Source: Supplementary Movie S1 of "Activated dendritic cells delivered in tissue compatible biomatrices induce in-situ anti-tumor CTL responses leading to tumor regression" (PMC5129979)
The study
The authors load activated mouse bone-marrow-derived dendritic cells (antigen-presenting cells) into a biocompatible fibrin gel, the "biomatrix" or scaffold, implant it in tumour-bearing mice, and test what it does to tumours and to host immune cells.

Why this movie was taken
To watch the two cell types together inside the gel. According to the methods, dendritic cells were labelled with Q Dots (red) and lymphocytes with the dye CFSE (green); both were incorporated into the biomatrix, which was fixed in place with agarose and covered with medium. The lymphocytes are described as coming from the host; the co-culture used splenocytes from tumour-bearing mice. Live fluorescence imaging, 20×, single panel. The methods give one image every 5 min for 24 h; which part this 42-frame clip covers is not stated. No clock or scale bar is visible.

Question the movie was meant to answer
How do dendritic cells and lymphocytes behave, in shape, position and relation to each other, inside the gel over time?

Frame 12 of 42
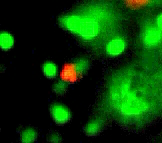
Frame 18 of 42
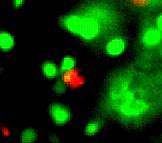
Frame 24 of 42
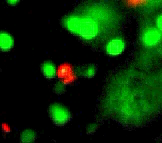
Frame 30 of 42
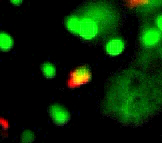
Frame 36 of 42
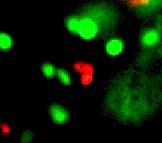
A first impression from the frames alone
Mobile lymphocyte returns to the same few places in the gel, as if using fixed pores or a cavity. Seen: the lymphocyte on the side toward the clumps sits at nearly the same gel position at frames 8, 15-16 and 22-24. On the flank facing the upper clump, its process tip at frame 17, its body at 18, its body at 34 and its thin tail tip at 39 fall within a fraction of a cell diameter of one another. The processes at 17 and 39 also run at similar angles, although the dendritic cell moved and changed shape between them. Inference: the waypoints belong to the gel rather than the dendritic-cell surface. The cell may be reusing pores, tunnels or a lacuna in the fibrin. If so, part of the 'prolonged association' would be mechanical confinement rather than adhesion or antigen recognition. The notes describe scanning but not this repetition of place. Identity through overlaps is uncertain, and a small accessible space makes some revisiting likely by chance.

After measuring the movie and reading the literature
Immune cell pair possibly penned in one pocket
In a fibrin gel, one lymphocyte keeps returning to the same small area beside a dendritic cell, perhaps because both sit in one small pocket; in a second movie a lymphocyte switches back and forth between such an area and one fixed neighbouring spot.

The first reader saw a lymphocyte come back to the same places around a dendritic cell and suspected the gel. The return is real. After drift correction (1-2.5 px) the lymphocyte revisits a site on the right (frames 8, 15-16, 22-24) and one at upper left (17-18, 33-35, 39), within about half a cell diameter.

Are the places tied to the gel or to the dendritic cell? The dendritic cell itself moves by up to 20 px, so the two can be told apart. Positions recur twice as often in gel as in dendritic-cell coordinates (16.5% against 8.1% of pairs), and far more than if the lymphocyte circled at random (3.5%, p<0.001). Yet a cell placed anywhere in the visited patch would revisit about as often (14.7%, p=0.21). S1 shows a small shared area, not favoured pores.

Together the two cells fill a disc of radius 18 px, and when one goes right the other goes left. A pocket would do this. A wall is not shown: a pair rolling about its midpoint fills the same area; the pair reaches further out when further apart; the midpoint drifts about 7 px; and the lymphocyte lies flat along the edge in only 7 of 15 frames. One clearly dark detachment followed by return (frame 36, 1 of 25 frames) speaks mildly for a pocket.

S2 is stronger. Between frames 11 and 41 the lymphocyte occupies one side spot in three spells, its centroid repeating to about 1 px while the dendritic cell moves more. Main and side signals alternate (r -0.91), total fluorescence is continuous at switches, and frames 12-13 show green in both places, as if one cell were passing between them. Against this, hazy green fills the main area at frames 3-10, dim green sits in both places at 42-44, and over frames 2-44 the correlation is only -0.54. S3 is uninformative.

So 2 of 2 assessable pairs show gel-fixed recurrence; cause is untested, since fibrin, depth and brightfield were not recorded. The disc could also be the dendritic cell's own, partly labelled body.

The paper reports agile lymphocytes and extended contacts; Figure 5B prints the S2 alternation without comment. Repeated contacts of enclosed dendritic cell-T cell pairs are known from droplets (PMC4657871) and guidance by matrix gaps from collagen (PMC2276041). The useful caution is modest: long contact in such a gel need not by itself mean antigen recognition. Fibrin reflectance imaging with antigen-free dendritic cells or beads would test it.

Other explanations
1. Adhering pair rolling around each other without a wall (about 30% for S1, 10% for S2). For: equal envelope when pair-centred, extent rises with separation, midpoint drifts. Against: f36 detachment and return; in S2 the side spot stays put while the dendritic cell moves.
2. Simple scanning of the dendritic-cell surface. Against: tighter clustering in gel than in dendritic-cell coordinates in both movies; angle nulls fail.
3. The disc is the dendritic cell's own body, only partly filled by QDots, with the lymphocyte on or in it (about 15%). For: a 34-36 px disc against 15-16 px lymphocytes is a plausible dendritic-cell size; frequent red/green overlap; slight haze inside the S2 disc (12.2 against 7.7 outside). Against: in S1 uncovered parts of the disc are as dark as outside in most late frames (differences about 1 grey level or less, except f32 and f41), though an unlabelled body would be dark too. Needs a membrane or brightfield image.
4. Several lymphocytes taken for one (S1 <10%, S2 about 15%). 
5. Artefact: drift too small; S2 f1 repeats f36 and f44 repeats f43, f1 not counted; S2 focus changes up to about f10.
6. Reusable tunnels in S1: not needed (p=0.21).

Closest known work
Nearest: PMC4657871 (opened, passages): dendritic and T cells enclosed together in droplets make transient, sustained and sequential short contacts between the same pair. Same: repeated contact of a confined pair. Differs: engineered droplet, calcium readout, no gel, no return to fixed places. Left as new: only the gel-fixed recurrence in a fibrin vaccine gel, in two pairs.
PMC2276041 (opened, passages): T cells in collagen squeeze through pre-existing gaps with little remodelling. Differs: migration, not a pair held in place.
PMC2980494 (opened, passages): NK and target cells confined in microwells to study encounters.
PMC10384826 (opened, passages): T cell killing in collagen-fibrin gels; movement details said to be poorly defined.
PMC4855688 (abstract only): T cell-dendritic cell contacts of 500 s or more taken as relevant; confinement could confound such a criterion.
Gunzer 2000 (T cell-dendritic cell contacts in collagen), cited in these papers, was not available.

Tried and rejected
Favoured waypoints in S1 beyond confinement: not needed (p=0.21). Envelope size as proof of a wall in S1: rejected. Tangential flattening against a wall: mixed, 7 of 15 frames. Gaps as proof of detachment: most thresholded gaps are bridged by dim green; one clearly dark. Dark arc in the green haze at frames 1-3 as sight of the pocket: may be blur. S3 as a no-contact control: unsuitable. Automatic centroids at f1-6 other than f4 dropped, f18 corrected.

